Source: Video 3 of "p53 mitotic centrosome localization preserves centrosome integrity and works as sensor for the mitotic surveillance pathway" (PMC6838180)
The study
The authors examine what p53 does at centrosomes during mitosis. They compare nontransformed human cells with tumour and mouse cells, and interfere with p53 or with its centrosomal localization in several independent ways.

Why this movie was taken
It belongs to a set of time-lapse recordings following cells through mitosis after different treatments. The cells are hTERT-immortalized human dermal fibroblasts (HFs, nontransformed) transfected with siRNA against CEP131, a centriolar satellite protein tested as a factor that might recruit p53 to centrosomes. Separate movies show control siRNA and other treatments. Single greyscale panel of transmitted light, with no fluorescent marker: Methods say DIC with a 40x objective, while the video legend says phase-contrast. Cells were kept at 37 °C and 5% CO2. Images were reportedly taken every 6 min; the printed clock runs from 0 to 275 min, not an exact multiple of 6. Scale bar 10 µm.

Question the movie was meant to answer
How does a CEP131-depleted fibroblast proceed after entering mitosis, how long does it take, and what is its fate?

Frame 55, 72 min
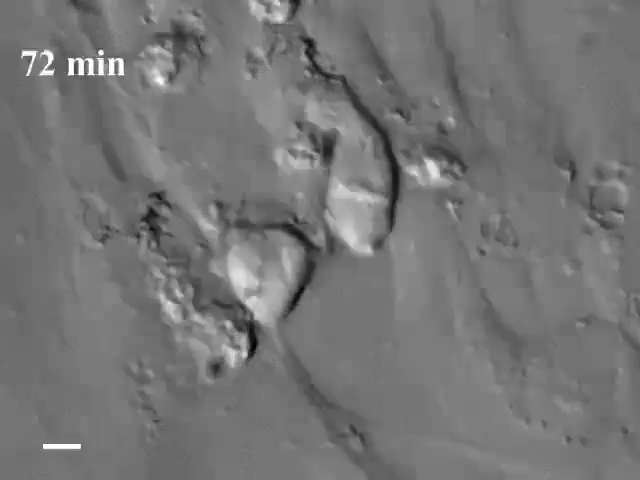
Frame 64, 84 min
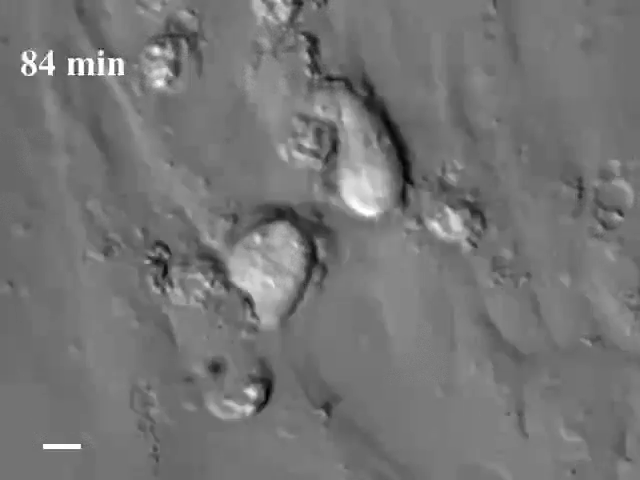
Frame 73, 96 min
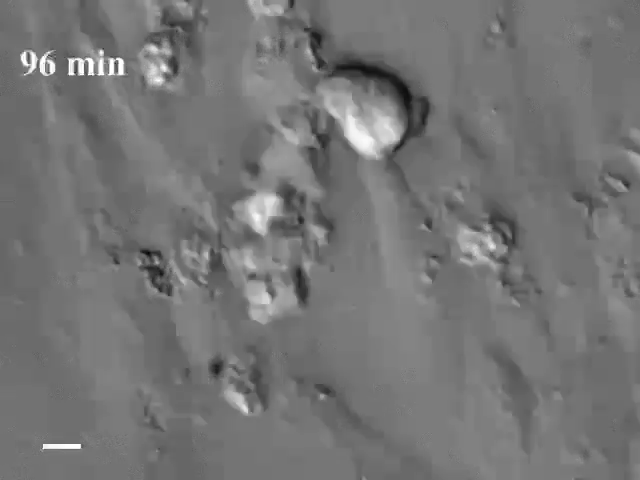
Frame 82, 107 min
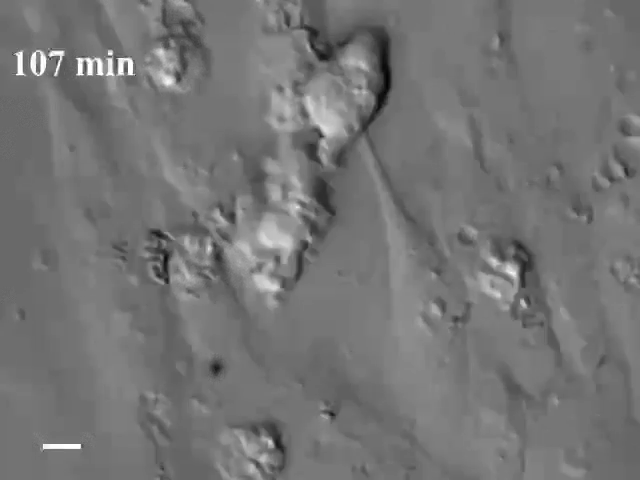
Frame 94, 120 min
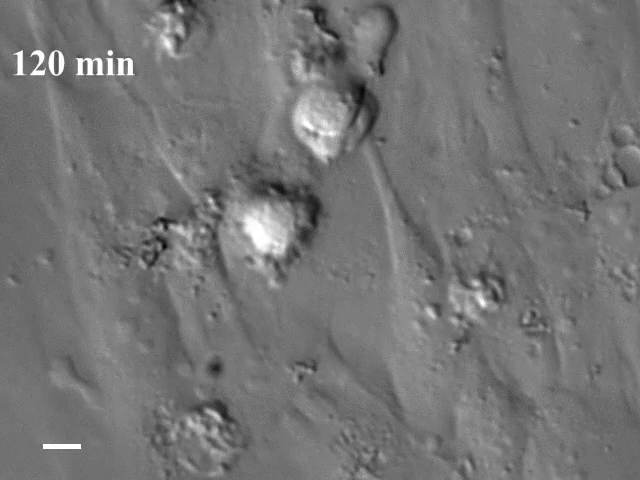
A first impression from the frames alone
The rounded cell first elongates along one axis, then merges back: possible failed cytokinesis rather than simple apoptotic blebbing. Seen: after about 72 min as a near-sphere, the cell becomes at 96-107 min a chain along one axis with two raised parts about 24 µm apart. At 102 min it carries a smooth terminal lobe about 15 µm across. By 114-120 min everything is one knobbed mass. Established: apoptotic blebbing usually acts around the whole cortex, whereas anaphase elongation and a regressing furrow act along one axis, and polar blebbing can accompany exit under high RhoA activity. Inference: the cell may have slipped out of mitosis or tried anaphase, failed to divide, and died or stayed hypercontracted afterwards. That would place the defect at mitotic exit rather than only before anaphase. Death within mitosis remains at least as likely, because no separated chromosomes are resolved.

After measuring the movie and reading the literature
Dying mitotic fibroblast briefly stretches, then shrinks away
One CEP131-depleted fibroblast that had stayed rounded for over an hour suddenly broke up into an irregular row of lumps, pulled back into one knobbly ball about 18 minutes later and eventually disintegrated, which looks more like violent blebbing at death than a division that failed.

What is missing comes first: this is one unlabelled cell, one event and three time points, and no second CEP131i movie exists. Chromosome separation, mitotic exit and caspase activity cannot be tested.

The lower fibroblast rounds up at 17-24 min and stays one mass until 90 min, with no chromosome plate or sister masses resolved. A plate seen face-on could be missed. By 96 min the body has broken up into a rough row of lumps, and by 114 min it is one knobbed ball. The reader's 24 um spacing at 96 min is right. Length goes from 35 to about 50 um and back to 34 um, but this depends on the mask: without the part touching neighbour and debris the ratio is about 1.4 instead of 1.9, and at a low threshold no change is measured. The two-part form holds at one of three time points; the others show three lobes.

Was it a failed division? The paper's one example, a p53-depleted U2OS cell in DIC, makes two smooth equal lobes with a midline furrow for over half an hour, then fuses and respreads. A normal U2OS division goes from round to two smooth bodies within one interval. The CEP131i cell shows unequal rough lobes, no midline waist and no respreading, and becomes debris by 240-252 min. The comparison crosses cell types, and the lobe counter misses V6's furrow at some times.

A test also went against plain death blebbing. The 2 featured dying cells in Videos 2 and 4 stay near-isotropic while blebbing, with ratios mostly 1.0-1.4. The axial spread is therefore unexplained: tethers and neighbours may cause it, or a short attempt at mitotic exit. I lowered my confidence in death from the rounded state to about 70%, with failed exit about 18% and spindle distortion about 10%.

The authors score this event as death at 78 min, which matches, and plot CEP131i deaths in Fig. 5b,c. Fig. 3c and S2c show knockdown and, in Fig. 3c, fragmented centrosomes, but no living cells. Distortion with unsuccessful division before mitotic death is known in U2OS cells with extra centrosomes (PMC3154265), and contraction in dying fibroblasts is established. What remains new is one unexplained shape change in one cell: low interest.

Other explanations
1. Anaphase or slippage with a regressed furrow, then death: about 18%. For: axial shape that ordinary deaths in V2 and V4 lack, merging back, two peaks at 96 min; a brief furrow between 6-min images could be missed. Against: three unequal rough lobes at 102-107 min, no midline furrow, no sister masses, no respreading. Comparison, 1 failed division (V6, U2OS, DIC): two smooth near-equal lobes with a midline furrow, 59 to about 96 min, then a smooth respreading cell; 1 normal division (V5, U2OS): round at 48 min, two smooth equal bodies at 54 min. The counter separates V6's lobes at 78-90 min but misses the visible furrow at 59-72 and 96 min, so lobe counts are supporting evidence only. Both comparison cells are tumour cells.
2. Distortion by a multipolar spindle from fragmented centrosomes, dying inside mitosis: about 10%; may coexist with the main explanation. For: three lobes; centrosome fragmentation rises to about 30% in CEP131i HFs (Fig. 3c). Against: no spindle marker, a single short episode.
3. Overlap with neighbour blebs and debris as the whole explanation: about 2%. It does affect the measured length but cannot explain the break-up of the cell body.
4. Compression, focus or splicing: rejected; present in best-resolved images at three clock times with neighbours intact.

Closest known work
Nearest: PMC3154265 (opened). p53-defective U2OS cells with extra centrosomes are 'repeatedly distorted by internal forces, unsuccessfully try to divide and finally die without detectably exiting mitosis'. Same: distortion before mitotic death. Different: tumour line, viral trigger, 12.5 h mean arrest, repeated distortions, caspase independence shown. Left as new: only that 1 CEP131i fibroblast shows one brief axial break-up at the moment scored as death.
PMC6838180 (source, opened): same cell scored as death, shape not described. PMC8087448 (opened): ROCK1 cleavage and contraction in apoptotic fibroblasts, not mitotic. PMC9520339 (opened): separates death in mitosis from death after slippage, including primary human fibroblasts, with dyes; drug arrest. PMC10724242 (opened): CEP131 knockout delays mitochondrial apoptosis in Jurkat cells. PMC4490561 (abstract only): beaded strings from apoptotic monocytes, not a whole-body chain.

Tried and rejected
Global brightness segmentation found no object at 96-107 min and merged debris before. My first V2 mask (ratio 1.03-1.66) was cut by its box; I had used it to say that ordinary death also stretches, and withdrew that after the wider test. V4 masks at the high threshold failed on some frames (3.42, 1.92), and the V4 lobe counter read 2 throughout, even on the intact round cell, so those values are unusable. Line profiles gave several peaks and did not discriminate. The upper neighbour shows a plate at 48-77 min, none at 84 min, and two bodies at 120-143 min, one spreading and one becoming a knobbed ball; it could be an abnormal division with one dying daughter, but overlap leaves identity uncertain, so I give it no weight. Searches: checks.

